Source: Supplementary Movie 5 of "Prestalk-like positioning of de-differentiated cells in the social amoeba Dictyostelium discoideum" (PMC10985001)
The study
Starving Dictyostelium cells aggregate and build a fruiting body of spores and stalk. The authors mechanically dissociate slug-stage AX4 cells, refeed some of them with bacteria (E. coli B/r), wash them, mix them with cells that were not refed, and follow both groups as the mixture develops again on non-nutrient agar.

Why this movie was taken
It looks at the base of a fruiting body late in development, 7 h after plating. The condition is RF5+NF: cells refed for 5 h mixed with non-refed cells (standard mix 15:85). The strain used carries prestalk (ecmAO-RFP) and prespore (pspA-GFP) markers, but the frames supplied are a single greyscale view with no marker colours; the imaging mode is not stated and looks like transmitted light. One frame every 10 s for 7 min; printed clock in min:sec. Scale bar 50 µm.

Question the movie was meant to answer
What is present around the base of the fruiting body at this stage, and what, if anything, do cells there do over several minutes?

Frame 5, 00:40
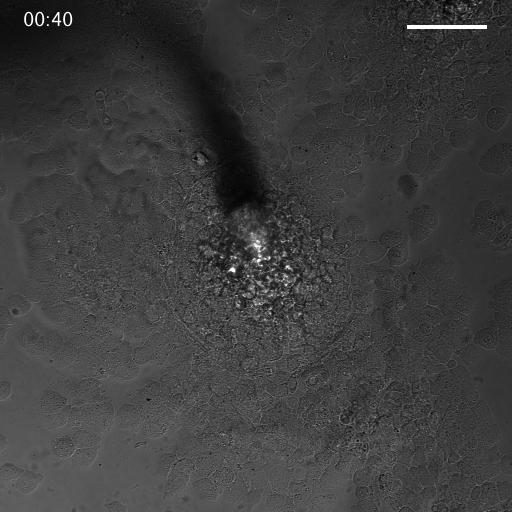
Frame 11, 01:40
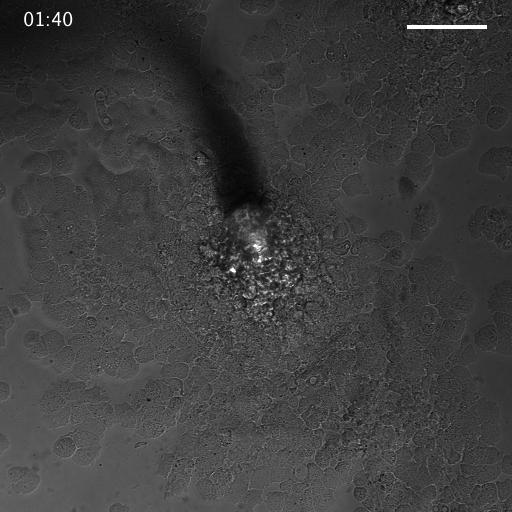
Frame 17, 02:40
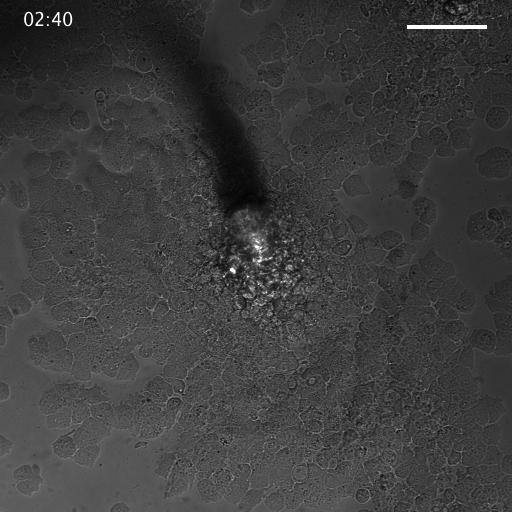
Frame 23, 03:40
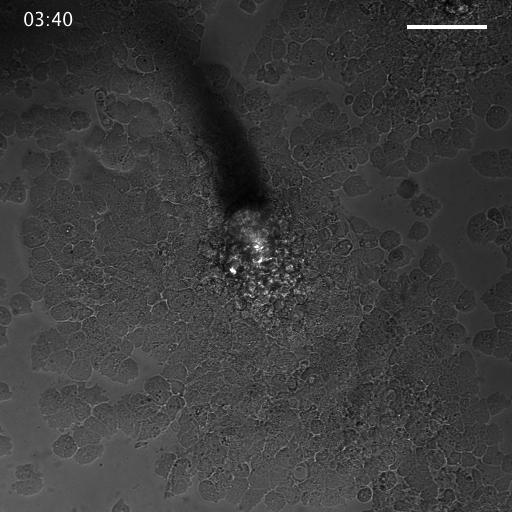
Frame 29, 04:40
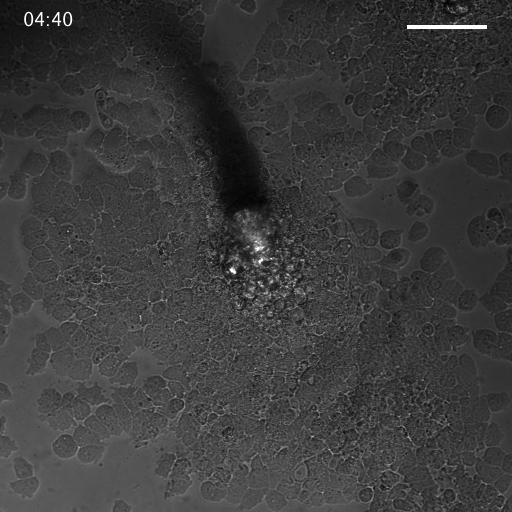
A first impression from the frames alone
An extensive population of live, touching amoebae surrounds a stationary base and does not stream toward it. Seen: many spread cells extend, retract, make and break contacts for minutes while the stalk and brightest basal material stay fixed, with no common heading toward the base. Known: densely packed, aggregation-competent Dictyostelium cells normally relay cAMP and move together. Inference: these cells may have left the developmental programme, for instance through refeeding, or be ordinary loners, or be between signals. Their number and close contact make the lack of coordination worth measuring. A non-refed mixture also leaves cells outside the base, so presence alone is not diagnostic.

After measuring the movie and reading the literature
Leftover amoebae wriggle but do not converge
Around the foot of one finished slime-mould fruiting body, a crowded layer of left-behind amoebae changes shape for seven minutes with no overall movement towards the foot, which the original authors already described briefly as solitary cells moving at random.

When a Dictyostelium fruiting body rises, some amoebae stay on the agar. The first reader saw a carpet of them round the base in Movie 5, alive but not streaming in. That holds for this one fruiting body. The cause cannot be tested here: the movie has no lineage colour, no cAMP reporter and no matched control at this frame rate.

Seen: spread cells lie all round a base that shifts by about a micrometre. Their texture changes much faster than the disc's (one-minute correlation 0.28-0.38 against about 0.75). Of separate textured patches, 134 of 283 in the first half and 158 of 309 in the second moved inward, about half each time. An added inward flow of 1 µm/min would have been read as 0.94. Net travel is small: median 0.8-0.95 µm in 3.5 minutes, about twice that of the disc, and only 12 of 592 patch tracks exceed 5 µm. Patches are not cells, but 7 of 10 chosen edge cells also moved 2 µm or less.

Against this reading: among the few late patches that moved more than 3 µm, 10 of 14 went inward, so a small converging minority is not excluded. Raw tracks share a heading, which the disc largely shares early on and which is probably drift. Focus or contrast also changes, so part of the rounding and contact breaking, mainly in the first half, may be optical.

The likely explanation is ordinary: solitary cells left behind at culmination, with no aggregation centre drawing them in. The control without refed cells, Movie 3, has such a carpet, and Fig. 2F shows scattered cells in both controls. Refeeding alters who is there: prespore-origin cells appear (Fig. 2G), and Fig. S4 reports a solitary bias, less clear in the colour swap. Refed cells express less carA and acaA, yet alone they still form mounds and tips. The expectation of streaming is weak this late, since cAMP oscillations fade by the slug stage in one study, though another abstract disagrees.

The source paper already states the result: solitary amoebae at the base 'displayed random movement (Movie S5)'. It gives no speed or heading, so the numbers here are all that is added. Motile non-aggregating cells were also known in 2014. Real, reported, low interest. Imaging NF+NF and RF5+NF bases every 10 s for hours, with refed cells labelled, would decide whether refeeding matters.

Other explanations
1. Refeeding-caused loss of cAMP relay or exit from the programme as the main reason. For: lower relay genes; Fig. S4A, refed GFP cells about 1.7x and 2.0x in the solitary pool; Fig. S2B, refed cells alone still leave many cells round the tip. Against: refed cells alone form mound and tip on time; they are 15% of the input; the control leaves a carpet; in the colour-swap of S4A the GFP (non-refed) solitary ratio stays near 1, so the bias is not equally clear both ways. About 12%; as a contributor to which cells are there, likely.
2. Between signals, or a slow minority already converging. For: only 7 min; 10 of 14 late movers >3 µm inward. Against: no activity pulse by eye (not validated on a known wave); early half shows no lean beyond 10 of 17. About 8%.
3. Focus or film noise as the whole account. For: real focus or contrast drift. Against: disc stays correlated while carpet does not; single cells relocate 5.2 and 9.5 µm in the clear frames. Under 3%.
4. Crowding, thin water film, drying or light stress making cells sluggish. Fits the small displacement; untested; could coexist.

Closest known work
Nearest: PMC10985001 (source, opened): same movie, same conclusion of random movement by solitary cells at the base. Left as new: only the numbers from one movie (no overall inward flow, small net displacement).
PMC4184345 (opened, passages): live, motile non-aggregating cells outside aggregates, able to feed and later aggregate. Differs: those never aggregated and were not refed slug cells; it separates them from cells left in slug traces.
PMC7081983 (opened, passages): loners as a heritable, signal-dependent partition. Differs: strain comparison and model, no refeeding or culmination base.
PMC6345914 (opened, passages): cAMP oscillation disappears by the slug stage. Differs: did not study left-behind cells in the passages read.
PMC6478855 (not opened, abstract only): reports cAMP waves in slugs, the opposite.

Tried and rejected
Global cell shrinking: contrast grows, but island masks do not shrink (A 593 to 630, C 680 to 768 µm2; masks include halo and are clipped) and a debris dot defocuses.
Texture-mask coverage: confounded by faint early cells.
Block matching at long lags: survivors biased to slow patches (221 of 1177 falling to 81), replaced by sequential tracks.
Dense overlapping patches (1005 of 1024 kept): over-counted and included blank background; replaced by non-overlapping textured patches.
Movies 1 and 2 as a convergence control: merged fluorescence and moving aggregates, so they show only that the tracker sees movement (20-50% of patches >5 µm in 3.6 min) and shared local heading, not wave detection.
Movies 3 and 4 for motility: sampled too slowly.

